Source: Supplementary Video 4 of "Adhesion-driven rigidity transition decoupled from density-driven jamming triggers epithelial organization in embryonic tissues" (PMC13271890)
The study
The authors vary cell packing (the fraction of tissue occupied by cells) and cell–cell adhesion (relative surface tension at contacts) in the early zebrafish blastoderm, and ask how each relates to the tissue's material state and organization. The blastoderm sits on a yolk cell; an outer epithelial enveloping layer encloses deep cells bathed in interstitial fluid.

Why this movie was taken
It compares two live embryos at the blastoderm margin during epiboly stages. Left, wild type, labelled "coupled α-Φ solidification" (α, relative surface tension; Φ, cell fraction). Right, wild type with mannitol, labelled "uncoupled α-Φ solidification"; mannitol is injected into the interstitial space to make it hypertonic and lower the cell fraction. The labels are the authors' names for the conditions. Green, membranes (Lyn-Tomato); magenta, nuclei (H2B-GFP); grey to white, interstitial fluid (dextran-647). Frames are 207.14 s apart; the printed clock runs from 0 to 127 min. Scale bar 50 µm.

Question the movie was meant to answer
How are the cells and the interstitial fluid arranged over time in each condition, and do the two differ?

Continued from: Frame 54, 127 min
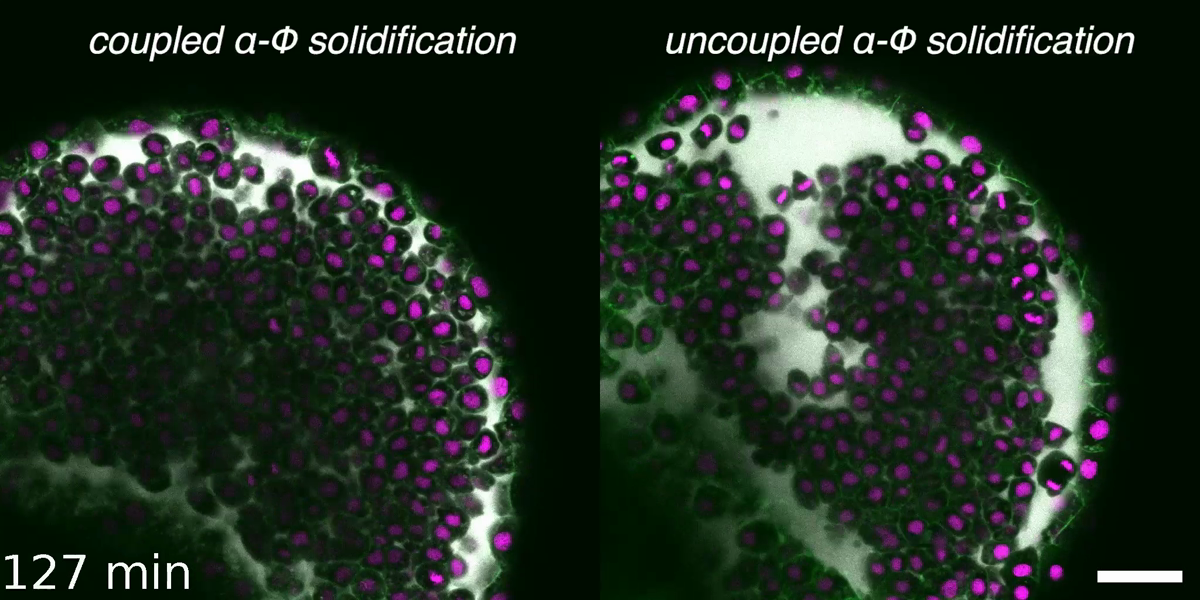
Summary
The blastoderm's deep cells share a space sealed between enveloping layer and yolk, so their arrangement depends on how much fluid separates them and how strongly they adhere. At 0 min wild-type cells are crowded around connected fluid gaps, whereas mannitol-treated cells are mostly rounded and dispersed in abundant fluid, with a few flattened contacts. Mannitol-treated cells then gather into a compact mass by 27 min, leaving a cell-poor pocket toward the margin. This mass reaches the margin by 44 min, and open fluid spaces in the section fall to about half their starting extent by 52–58 min. They then regrow: a large lake persists from 62 min onward, and yolk-side gaps that open from 51 min join into a layer. The lake's borders are repeatedly rebuilt: marginal cells loosen by 79 min, pack again by 86–100, bridge the neck from 117 to 124 and begin to loosen at 127. Adhesion probably closes small gaps while large spaces remain, although section drift and cell movement could contribute. From about 103 min, cells line the yolk beneath the fluid in the mannitol embryo, possibly internalizing mesendoderm. Wild-type cells stay evenly packed, with fine internal gaps and changing superficial pockets; fluid also gathers along the yolk in patches by 113–117 min and continuously by 124. Divisions continue in both embryos.

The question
Yes, the arrangements differ. Wild-type cells stay distributed through the blastoderm, with fluid in fine gaps and mainly superficial pockets (27, 79, 100 and 127 min). Mannitol-treated cells go from dispersed (0 min) to dense groups beside large fluid spaces (27, 79, 100 and 127 min), so low packing overall coexists with tight packing locally. The movie answers clearly for these two embryos, but only partly for the mechanism. It shows one embryo per condition in a single, shifting plane; both embryos jump together at 34–37 and 86–89 min, and dimming with depth makes inner contacts hard to judge. It measures neither α, whole-tissue Φ nor stiffness, so it cannot show that either tissue solidified.

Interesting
1. Weakly attached mannitol-treated cells align chromosomes (89, 96 and 127 min). Broad neighbour contact therefore seems unnecessary for reaching metaphase; I am fairly confident, though contacts may lie out of plane. Volumetric imaging could test this, and spindle tracking could show whether contact instead sets division orientation.

2. Deep cells become smaller and more numerous in both embryos: the spacing between neighbouring nuclei falls from about 23 µm at 0 min to about 16 µm by 100–127, probably because cells divide with little growth. Smaller cells could change gap size and contact number independently of adhesion. I am moderately confident, since the section shifts. Segmenting volumes over time, and slowing division, would test it.

3. The mannitol lake persists although its neck narrows from 100 min, is bridged from 117 to 124 and loosens at 127. Cell groups may make contacts too few or weak to fuse stably, or division and fluid flow may part them. I am unsure, because the loosening rests on one final frame and drift could mimic it. Fast three-dimensional imaging with labelled E-cadherin, then lowering adhesion or blocking division, would separate these explanations.

4. Fluid gathers between yolk and deep cells in both embryos by the end, and in the mannitol embryo separate cells line the yolk beneath it (103–127 min). If these are mesendoderm, the fluid layer could mark the cleft between germ layers. I am unsure; a mesendoderm reporter would test it.

